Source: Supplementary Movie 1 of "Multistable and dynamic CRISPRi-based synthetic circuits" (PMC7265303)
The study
The authors build gene circuits in Escherichia coli from catalytically dead Cas9 (dCas9) and single-guide RNAs that block transcription of chosen promoters, and test how the circuits behave in populations and over time.

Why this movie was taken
It follows a circuit of three nodes in a ring, each repressing the next. E. coli MK01 carry the ring on one plasmid and constitutive dCas9 and the RNA-processing enzyme Csy4 on another. Each node has its own fluorescent reporter: mCherry, mCitrine or Cerulean, overlaid in one panel (apparently red, yellow-green and blue-cyan; the paper gives no colour key for the movie). Two to three bacteria were loaded per microfluidic chamber (1.2 µm high, 12 µm wide, 60 µm long) and grown at constant medium flow for 3 days. Imaging started after 20 h, once cells had filled the chamber, with one image every 10 min; 313 frames would be about 52 h. No clock or scale bar is visible in the frames examined; the frame shape matches one chamber.

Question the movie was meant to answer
How does expression of the three reporters behave over time, in single cells and across the chamber?

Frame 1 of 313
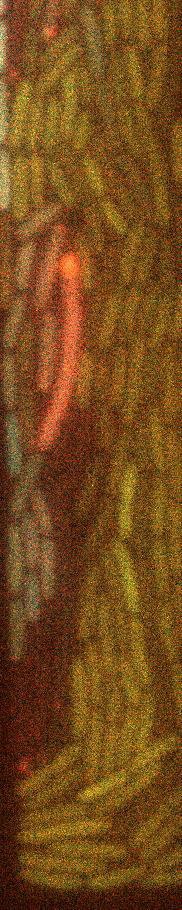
Each E. coli cell here carries a ring of three genes in which every node shuts off the next. Csy4 probably cuts each node's transcript to free its guide RNA from the reporter message. The guide then directs dCas9 to the next promoter, where the bound complex blocks transcription without cutting DNA. Three repressions in a loop make delayed negative feedback, so the nodes could take turns, or settle at an intermediate balance. Turn-taking requires old repression to fade, probably as growth dilutes guides, dCas9 complexes and the reporters, so reporter light should lag promoter activity. The movie tests whether the cells cycle, and whether neighbours, which have no designed signal between them, stay in step.

After 20 h of growth, mCitrine appears to dominate in most of the packed cells, assuming reporters are shown in their usual hues. The population is therefore largely in one phase, perhaps through shared ancestry. It is not uniform: a cluster along one side wall looks richer in Cerulean, and one very long cell is strongly mCherry-positive with a bright focus at its pole. That cell has probably failed to divide, and the focus may be aggregated protein. The dim pocket beside these cells could be empty or hold weakly expressing cells. One frame cannot separate oscillation from stable differences.

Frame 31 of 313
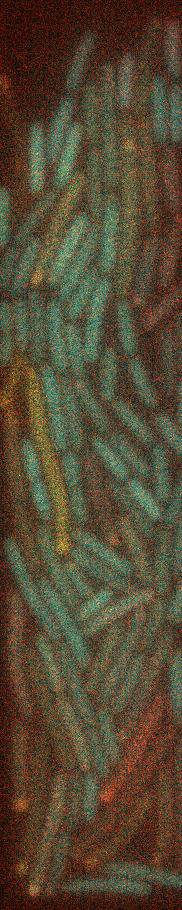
Most of the population has handed over from the mCitrine phase to the Cerulean phase in about 5 h, which argues against stable expression differences, though one handover is not yet a cycle. mCitrine first brightened for roughly 100 min. Many cells then carried both reporters before Cerulean came to dominate, and Cerulean is now dimming. That overlap is expected if a silenced reporter disappears mainly through growth and division. If Cerulean rose because its repressor faded, the ring probably runs mCitrine blocking mCherry, mCherry blocking Cerulean, and Cerulean blocking mCitrine. mCherry should then rise next, and the few reddish cells near the end wall may be early examples.

Most neighbours change nearly together without designed signalling, probably because they inherit similar guide and reporter levels from recent common ancestors. Synchrony is imperfect: cells along one side gained Cerulean earlier, and an elongated cell that barely lengthens still holds mCitrine, perhaps because it dilutes its contents slowly. The original mCherry filament also hardly lengthens, and is carried out of the chamber within about 100 min. A Cerulean filament behaves differently: it roughly doubles in length in an hour without visibly dividing, reaching about half the chamber, and shares its neighbours' phase, so a delay in division need not stop growth or the circuit.

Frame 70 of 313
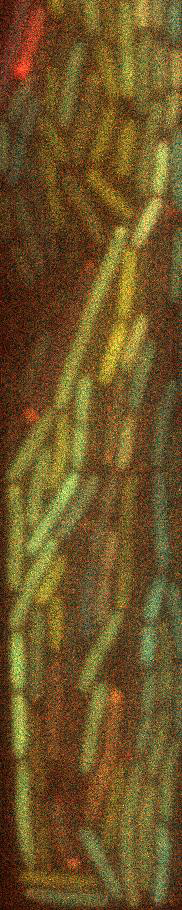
The population has now gone once round the ring, so these cells are oscillating. Over about 6.5 h, Cerulean faded and mCherry rose through much of the chamber within about 2 h. mCitrine then replaced mCherry, and many cells are now adding Cerulean again. This order matches the predicted wiring: as Cerulean's guide is diluted, mCitrine escapes repression, and its own guide then shuts off mCherry. Roughly 9 h separate the two mCitrine highs, several generations if growth is fast, which fits a clock paced by dilution.

Phase is shared only loosely. When mCherry dominated the middle, cells at the end wall still held Cerulean with other reporters mixed in, and now Cerulean-leaning cells line one side while mCitrine prevails elsewhere. Random differences in guide or plasmid number probably let lineages drift, though growth differences by position could contribute. Scattered strongly mCherry-positive cells, often with polar foci, persist off-phase, perhaps because aggregates or slow growth retain the reporter.

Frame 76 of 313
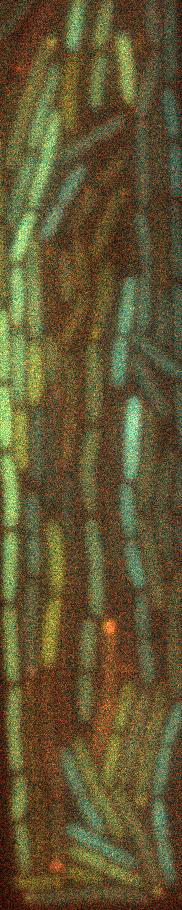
The population is moving into its second Cerulean phase, in the order the ring predicts. Over this hour, files of cells along one side wall shift from mainly mCitrine to a mCitrine-Cerulean mixture, while the opposite file becomes more purely Cerulean. One cell there brightens strongly as it is carried along. mCherry's guide has probably been diluted enough to release Cerulean, while mCitrine protein made earlier lingers.

Growth also changes which cells are seen. Cells divide and push their neighbours away from the end wall, where cells barely move. The bright mCherry cell and many mCitrine-rich cells farthest from that wall are carried out of view, so part of the chamber-wide shift is replacement by kin rather than switching in place.

Phases still differ among neighbours: a mCitrine-rich pair lies beside greener cells, and dim interior cells show little Cerulean. The focus-bearing mCherry cell keeps its bright pole and does not clearly lose its fainter body signal, so this hour shows an off-phase cell but does not test whether the focus resists dilution.

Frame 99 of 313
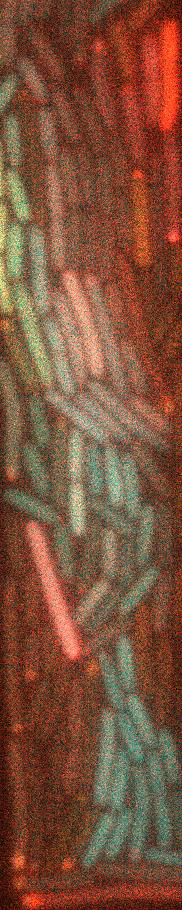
The ring is moving from its second Cerulean phase toward mCherry, but the handover is patchy. Over nearly 4 h, mCitrine fades from most cells and Cerulean-rich descendants fill much of the region near the end wall. mCherry then rises along one side wall in the last 2 h or so, while cells packed against the end wall also redden. Paler cells between these groups carry both mCherry and Cerulean, as expected if mCitrine's guide has been diluted enough to free mCherry while old Cerulean lingers. Part of the general reddening may be glow or display scaling.

The mCitrine-rich pair seen earlier grows into a file of similar cells that stay off-phase until carried away, so timing appears to be inherited through a lineage.

The mCherry cell keeps its single polar focus as it is pushed outward, roughly tripling its distance from the end wall in 2.5 h. If growth is even, this implies a doubling time near 1.5 h, or about six generations per 9-h cycle.

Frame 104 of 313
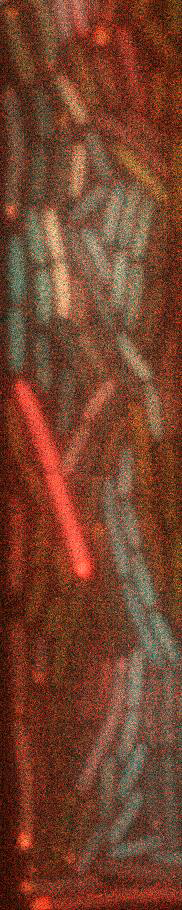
The ring is advancing from Cerulean to mCherry within individual cells, not only through replacement by kin. The clearest case is the long mCherry-positive cell, which brightens and loses its paler mixed signal over 50 min. It lengthens about 1.4-fold without visibly dividing, so its mCherry must be made faster than growth dilutes it, while older Cerulean probably thins out. Its elongation implies a doubling time near 1.5 h, supporting the earlier estimate. It also shows that delayed division need not stop growth or the circuit.

A shorter neighbour reddens too. Near the end wall, Cerulean dims and cells at the cluster's edge gain mCherry, while those deeper inside remain mainly Cerulean. That spread fits lineages releasing mCherry at different times, as mCitrine's guide probably falls below an effective level.

A paired lineage turns from pale to peach, suggesting mCherry joining retained mCitrine and Cerulean. The mCitrine-rich file and the focus-bearing cell are carried out of view, so their later phases are unknown.

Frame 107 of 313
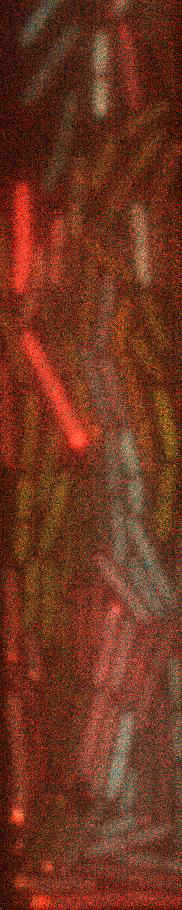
The long mCherry-positive cell divides within the first 10 minutes, near its middle, into two daughters of similar length. They are about equally bright, as expected when soluble mCherry, and probably the guides and dCas9, are shared out with the cytoplasm. Sisters thus start the next phase nearly in step without signalling. The bright pole goes to only one daughter, consistent with an aggregate that is inherited whole. Division was therefore late, not blocked.

Other lineages keep advancing. Near the end wall, several Cerulean cells take on mCherry while a few neighbours stay Cerulean-rich. Dim files along both sides gain weak mCitrine, probably because they are further round the ring and Cerulean's guide is running low.

The peach pair and most of the outer Cerulean cluster are carried out of view. The sisters separate and jump outward in the last 10 minutes, faster than their own growth explains, so loosened packing or flow probably contributes. This makes displacement a poor measure of doubling time here.

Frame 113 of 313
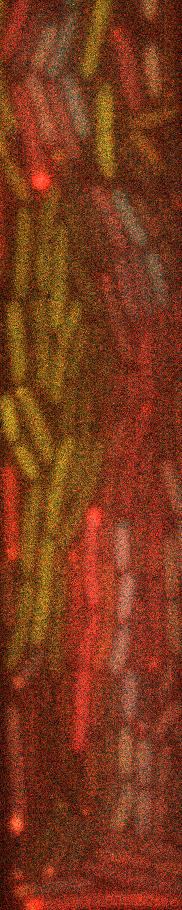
The population is splitting into lineages about a third of a cycle apart. Along one side, previously dim cells brighten in mCitrine over about an hour and grow into files, supporting release from Cerulean's guide; on the opposite side, mCherry spreads through cells that are still one step behind. No signal was designed to pull these groups together, so each probably keeps its inherited timing.

One Cerulean-rich lineage near the end wall roughly doubles in total length within 40-50 minutes and divides into a file while turning pale pink. Dilution of Cerulean as mCherry accumulates would produce this. An adjacent mCherry-rich file lengthens much less, so the earlier 1.5-h doubling time cannot be applied to every cell.

The outer mCherry sister is carried away. The focus-bearing sister dims along its body while its pole stays bright, so mCherry synthesis has probably fallen below dilution. This strengthens the case for an aggregate that outlasts the oscillation.

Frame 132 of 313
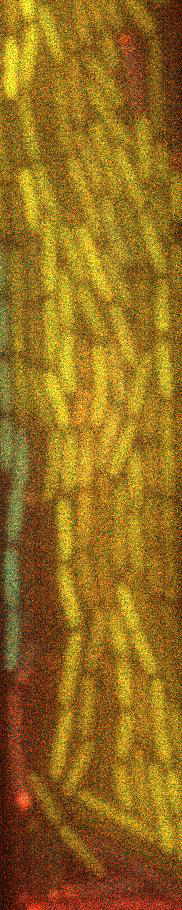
The ring is entering its third mCitrine phase, and most of the chamber looks in step again. Over about 3 h, cells near the end wall gain mCitrine as the paler mCherry-Cerulean signal fades. Their growing, dividing descendants fill the chamber, while the brightest mCherry file is carried out, one of its cells already mixed with mCitrine. Renewed uniformity therefore comes partly from replacement by a similarly timed population, and needs no signalling.

The early mCitrine files along one side wall keep their lead, adding Cerulean within about an hour. Most are displaced, leaving a Cerulean-rich file beside mCitrine neighbours.

A corner cell with a polar focus neither lengthens nor changes phase, so it is dormant or dead. Its retained mCherry fits the idea that reporters clear by growth, though a dead cell says little about the circuit.

mCitrine is still brightening about 11 h after its last high, so the earlier 9-h period looks too short or variable.

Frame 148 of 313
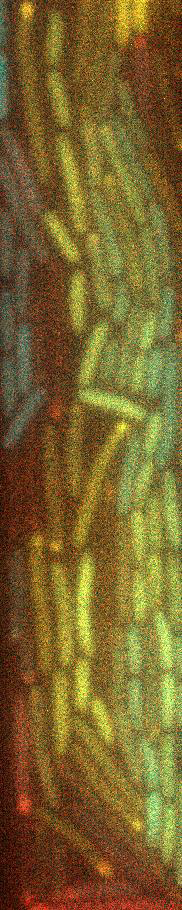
The ring is entering its third Cerulean phase, again straight after mCitrine, so the order holds into a third round. mCitrine stays high for over an hour. Cells along one side wall near the end wall then gain Cerulean over roughly the last 1-1.5 h, and their dividing files push outward, so much of the spread is descent. Comparable mixtures were last widespread about 12 h ago, strengthening the doubt about a 9-h period.

The central file still holds mainly mCitrine and only some of its outer members turn greener, so lineages side by side differ in timing. Along the opposite wall, the leading Cerulean cells dim and some become greyish-pink, probably the first mCherry as mCitrine's guide runs low. The dark strip beside them could be empty or hold unlit cells.

Several mCitrine cells near the corner dim without gaining Cerulean, leaving bright poles. Aggregates in slow-growing cells would explain this. The focus-bearing corner cell remains inert.

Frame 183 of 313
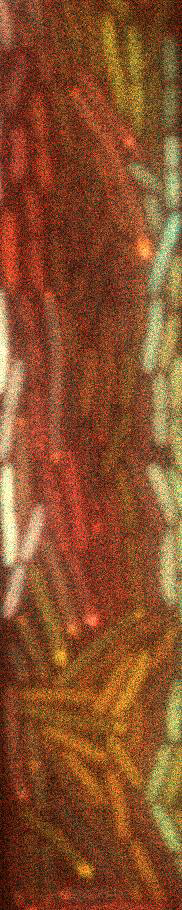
The ring completes its third Cerulean phase and most of its third mCherry phase, and a fourth mCitrine phase is probably beginning. Cerulean dominates within about 2 h as mCitrine thins out. Over the next 2-3 h many cells turn greyish-pink and then mCherry-rich, as expected once mCitrine's guide no longer holds mCherry off. By the end mCherry is dimming centrally, while cells near the end wall look orange, suggesting new mCitrine joining leftover mCherry. The mCherry highs are now roughly 11-12 h apart, so the 9-h period was too short for these later cycles.

Synchrony breaks again by lineage. One focus-bearing cell becomes mCherry-rich early, among Cerulean neighbours, before being carried outward. A file along one side wall keeps mCitrine and Cerulean and ends nearly white, probably because mCherry is added before they clear. Opposite, a file of mixed mCitrine-Cerulean cells appears, its ancestry untraceable here.

Dim mCitrine cells with bright poles near the corner barely grow or change, supporting the link between growth and cycling.

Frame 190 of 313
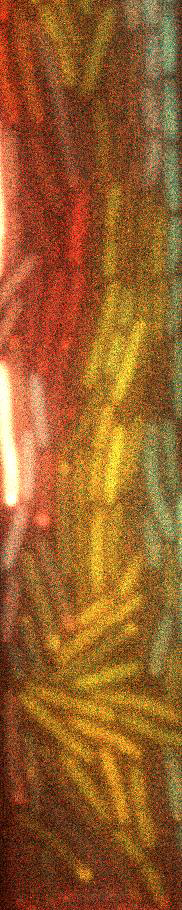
The ring is now clearly entering its fourth mCitrine phase, which firms up the earlier tentative reading. Cells near the end wall shift from orange mixtures to mainly mCitrine over about 70 minutes, as expected if Cerulean's guide has run low and leftover mCherry is thinning out. One mCitrine-bright cell elongates and divides within roughly 50 minutes. Its similarly bright daughters move outward into the dim centre, so the new phase spreads there at least partly by descent.

Both side walls keep different timing. The mixed mCitrine-Cerulean file dims and loses its mCitrine tint, leaving mainly Cerulean, so it is probably about a third of a cycle ahead. Opposite, the nearly white lineage turns pinker and brighter, supporting the idea that mCherry is added before older reporters clear. One of its cells lengthens about 1.4-fold without visibly dividing, so slower dilution probably helps it accumulate reporter. mCherry-rich cells between this lineage and the mCitrine file have not yet handed over.

The dim focus-bearing corner cell remains inert.

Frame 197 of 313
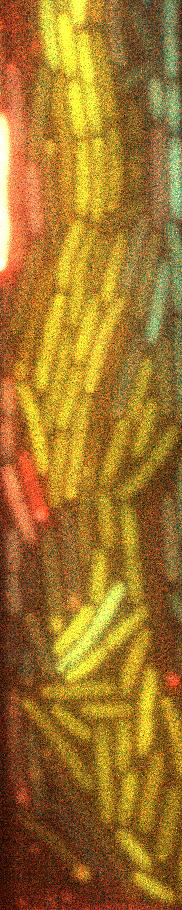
The fourth mCitrine phase now fills the middle of the chamber. Near the end wall, cells lose their orange tint, as expected when leftover mCherry is diluted while mCitrine is still made. One mCitrine cell in the central file lengthens about 1.5-fold in 50 minutes as it brightens, so synthesis outpaces dilution at roughly a 1.5-h doubling time. The mCherry-rich cells further out do not visibly hand over: the most distinct one stays mCherry-rich until it leaves. Replacement by mCitrine kin therefore explains much of the shift there.

One cell in a bright pair gains Cerulean within about 30 minutes while its partner stays mainly mCitrine, so even adjacent cells diverge, perhaps through unequal guide levels.

Along one side wall, the brightest nearly white cell is pushed outward but hardly lengthens, suggesting that stalled growth helps it retain reporter. Nearby, a focus-bearing cell brightens in mCherry while barely moving or elongating, so slow growth need not silence the circuit. Cerulean cells persist opposite.

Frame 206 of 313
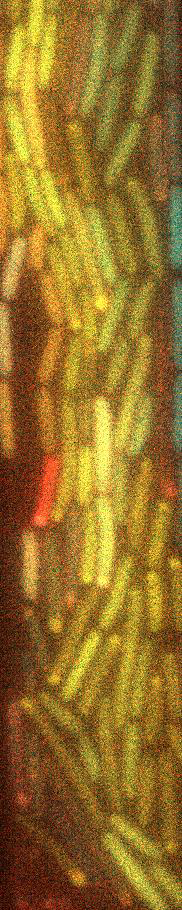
A few lineages are probably starting the fourth Cerulean phase while the chamber as a whole is still in mCitrine. Files on the side away from the mCherry-rich cells turn greener over about an hour as they grow outward, consistent with mCherry's guide falling low enough to free Cerulean. Total Cerulean has not yet risen, so this start is local and too early to use for timing the cycle.

Along the opposite wall, pink cells become orange as they move outward, so this lagging lineage is adding mCitrine to leftover mCherry. The focus-bearing mCherry cell among them neither lengthens appreciably nor hands over in 90 minutes, supporting the link between dilution and cycling. The very bright, nearly white cell is carried out, taking with it glow that had exaggerated mCherry nearby.

The earlier Cerulean gain in one cell of the bright pair was not sustained: it returns to pale yellow, then divides into two similarly pale daughters, so it is weak evidence for divergence. mCitrine cells beside the end wall roughly double in length, again fitting a 1.5-h doubling time.

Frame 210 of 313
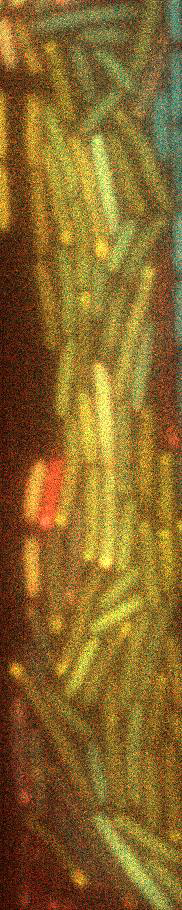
The fourth Cerulean phase is now better supported, because individual cells gain Cerulean without being replaced. One cell beside the end wall turns from yellow-green to pale green over 40 minutes while staying put, and its neighbour stays richer in mCitrine. A central cell brightens and makes the same shift while lengthening roughly 1.3-fold. mCherry's guide has probably fallen low enough in both to release Cerulean. Elsewhere the shift is also replacement: the brightest outer mCitrine cells are carried away and dimmer, greener cells take their place.

The lagging lineage moves on too. A pale pink cell next to the focus-bearing mCherry cell divides within about 20 minutes, and both daughters turn orange, as expected when mCitrine joins leftover mCherry and older Cerulean is diluted. The sisters change together, supporting inherited timing. The mCherry cell touching them neither grows nor hands over, strengthening the link between growth and cycling. Cerulean cells along the opposite wall move outward without clearly entering mCherry.

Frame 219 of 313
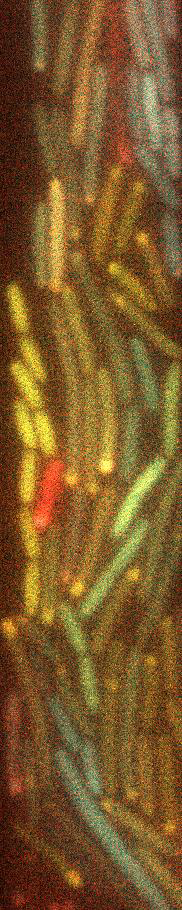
The lagging lineage completes its handover to mCitrine by growing through it. The two orange sisters beside the focus-bearing mCherry cell become a file of about seven or eight nearly pure mCitrine cells in 90 minutes. Their total length rises about threefold, a doubling time nearer 50-60 minutes, so the earlier 1.5-h figure is not general. mCitrine synthesis must outpace that dilution, while leftover mCherry thins out. The touching mCherry cell neither lengthens nor changes, a strong side-by-side contrast.

The fourth Cerulean phase is patchier than earlier notes implied. The long cell beside the end wall goes from pale green to mainly Cerulean as it elongates, and diagonal cells in the middle turn greener. Many packed cells nearby instead dim while staying mCitrine-tinted.

Cerulean cells along the opposite wall turn greyish-lavender as they move outward, probably as mCherry joins Cerulean, though reddish glow may contribute. The chamber thus holds lineages in several phases at once.

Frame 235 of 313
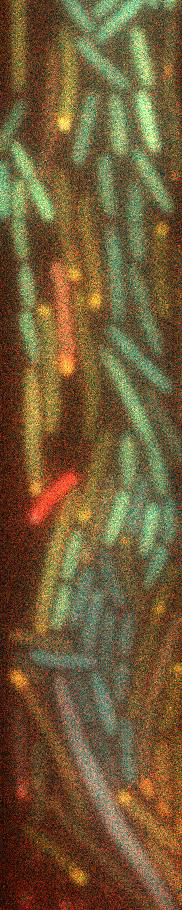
The ring completes its mCitrine-to-Cerulean handover mainly through the fastest-growing lineages. A few mixed mCitrine-Cerulean cells divide into files that push outward and fill much of the chamber over about 2 h. They then dim and become more purely Cerulean, as leftover mCitrine is probably diluted. The lagging mCitrine file follows: its outer cells gain Cerulean within about 80 minutes, so this fast-growing lineage has largely caught up without any designed signal.

The patchiness noted earlier now looks partly like a difference in growth. Dim, mCitrine-tinted cells with polar foci lengthen little and mostly do not hand over, and the bright mCherry cell only pivots. Slow growth is not an absolute block, though: a focus-bearing cell among the Cerulean files gains mCherry while barely moving.

The long cell beside the end wall is a step ahead, turning from Cerulean to greyish-pink in place as mCherry probably escapes repression. Its visible length grows only about 1.4-fold, without division.

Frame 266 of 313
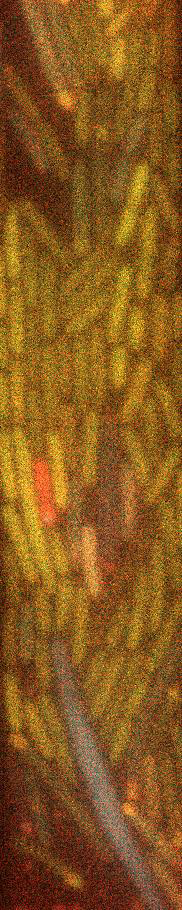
The fast-growing population passes through mCherry and enters its fifth mCitrine phase, again in ring order. Over the first 100 minutes Cerulean files dim and turn greyish-pink. mCherry then predominates weakly at about 3-3.5 h, though glow from one very bright passing cell may exaggerate it. Cells turn orange, and within the last 50 minutes mCitrine appears through most of the chamber, probably as Cerulean's guide falls too low to block it. Comparable rises of mCitrine are about 12 h apart, within the 11-12 h range suggested by the preceding rounds.

The renewed uniformity is partly selection by growth: many slow, focus-bearing cells in the middle are pushed outward while dividing cells fill the space.

The long cell beside the end wall now looks stalled rather than a step ahead. It stays greyish and barely lengthens while neighbours overtake it. The persistent mCherry cell also hardly grows, turning only slightly orange between mCitrine cells, perhaps from their glow. Both strengthen the link between dilution and cycling.

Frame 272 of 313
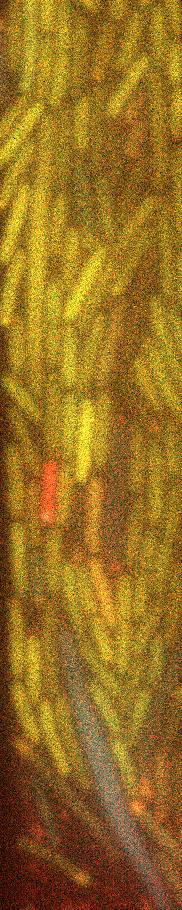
The fifth mCitrine phase is strengthening as its brightest lineages grow outward. Within about 30 minutes, mCitrine cells fill the dim outer pocket and displace its slow, focus-bearing occupants, so replacement by kin does much of the work there. The bright file beside the persistent mCherry cell is also pushed outward.

A pale peach cell near that mCherry cell shows the handover within one lineage. It lengthens, divides by about 30 minutes, and both daughters turn orange. mCitrine is probably joining leftover mCherry as Cerulean is diluted, and the sisters' shared timing again fits inherited contents. The mCherry cell neither lengthens nor hands over. Its faint orange cast remains after the bright file on one side leaves, so glow from that file cannot fully explain it.

A few cells beside the long greyish cell turn greener, perhaps the first release of Cerulean. The long cell itself barely changes, and the corner cells remain inert.

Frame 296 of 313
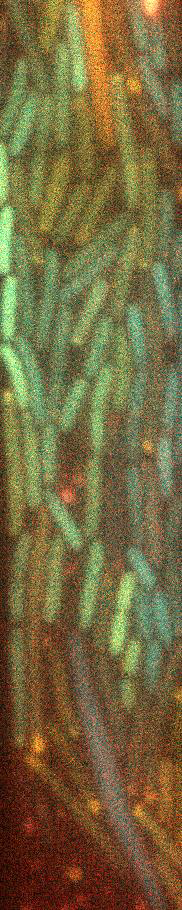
The ring is handing over to its fifth Cerulean phase, roughly 10 h after the fourth. One fast lineage leads: mixed mCitrine-Cerulean cells beside the long greyish cell become a strongly Cerulean cluster within about 2 h. Its descendants spread along that side wall, then dim and turn bluer as leftover mCitrine is probably diluted. Cells opposite gain Cerulean over the last 2 h, so mCherry's guide seems to run low there later. Some central cells still favour mCitrine.

The persistent mCherry cell loses its body signal abruptly, within a single 10-minute interval about 50 minutes in, but its focus stays in place. Without growth, dilution cannot explain this; the cell probably lysed, releasing soluble mCherry and leaving an aggregate. A dim mCitrine cell near the corner does the same within the next half hour, losing its body signal in about 20 minutes while its polar focus remains. Failure to cycle in such cells may therefore reflect poor health, which makes them weaker evidence for dilution than earlier notes claimed.

A long orange cell farther out keeps mixed mCherry and mCitrine for over 2 h without handing over, and the greyish cell stays stalled.

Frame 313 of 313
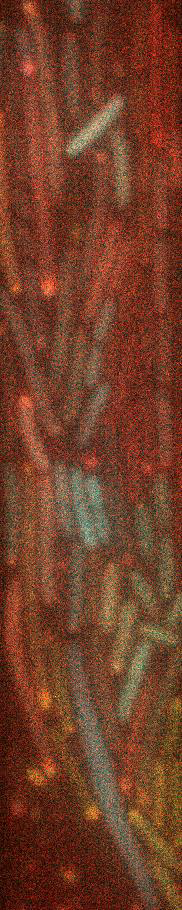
The ring is entering its fifth mCherry phase, again straight after Cerulean, so the order holds to the end of the movie. The Cerulean-leading lineage moves on first: within about 1-1.5 h its wall turns pink to strongly mCherry-rich, probably because mCitrine's guide has run low. Opposite, Cerulean brightens for over an hour before most of the brightest cells are carried out. Files nearer the end wall turn from green through brownish-orange to pink as they grow, so individual lineages hand over too. Glow probably exaggerates the final reddening.

A small Cerulean lineage multiplies without handing over, and mixed mCitrine-Cerulean cells near the end wall only become paler and peach-tinted. The long greyish cell barely changes, and the isolated focus persists, as expected of an aggregate.

This phase begins about 10 h after the last mCherry high. Across 52 h the population thus cycles repeatedly, roughly every 10-12 h after the first round, with timing inherited by lineage rather than locked chamber-wide.

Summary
Each *E. coli* cell carries a ring of three genes, each blocking the next through guide RNA and dCas9. As cells grow, they probably dilute old guides and reporters, so repression fades and the next node switches on. Reporter protein lags behind promoter activity, which explains the mixed cells at handovers.

Assuming usual display hues, the population began mainly in mCitrine (0 h), passed to Cerulean by about 5 h, then mCherry, and returned to mCitrine by about 11 h. The order mCitrine, Cerulean, mCherry held in later rounds. mCitrine peaked again near 22, 33 and 46 h, and the fifth mCherry phase was beginning at 52 h. After a first mCitrine interval of about 9 h, similar stages recurred roughly every 10-12 h, averaging about 11 h. Lineages spread by growth and were pushed out, so chamber-wide changes combined switching within cells with replacement by kin. In the first 20 h, outward movement mostly rose with distance from the end wall, implying doublings of roughly 60-100 min, or about 7-11 generations per 11-h cycle. Later, slow or stalled cells accumulated near the end wall, and by the last third most cells in roughly the innermost 30% of the chamber hardly moved. Some slow cells never visibly handed over.

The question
The reporters rise and fall repeatedly in a fixed order through about four and a half rounds. Chamber-wide phases are recognisable but loose: frame 1 is mostly mCitrine, whereas frames 183 and 219 hold several phases side by side. Frames 31, 70, 132, 190, 235, 266 and 313 track the sequence.

The movie answers the population part clearly and the single-cell part only partly. Individual handovers are visible (frames 104, 210, 219), but outflow prevents following a cell or lineage through many cycles. Period estimates are chamber averages, synchrony is judged by eye, display scaling and glow affect weak signals, and there is no control ring. The dilution mechanism is inferred. A similar ring in pneumococcus has a period near 590 min, about 11 divisions (PMC10656556), which is also many generations per cycle.

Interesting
Timing runs in families. Sisters changed together (frames 210, 272), while adjacent files differed by about a third of a cycle (frame 113). Inherited guide and reporter levels could explain this. I am fairly confident of the pattern, less of the cause. Test by tracking lineages and measuring how sister correlation decays, with position and growth rate controlled.

Non-growing cells often failed to cycle. In frame 219, an mCherry cell stayed fixed while touching a lineage that grew about threefold in 90 minutes. Dilution may pace the ring, but that cell later lost its body signal within 10 minutes (frame 277) and probably lysed, so ill health is an alternative. Confidence is moderate. Test by varying growth rate with nutrients, adding a viability dye, or tagging reporters for degradation.

Polar foci outlasted cytoplasmic signal and passed to one daughter (frame 107); two remained after their cells' body signals vanished abruptly (frames 277 and 280). Aggregates are likely, and they may mark ageing or expression burden. Confidence is moderate for aggregation, low for burden. Test with a labelled IbpA chaperone and single-reporter or no-dCas9 strains.

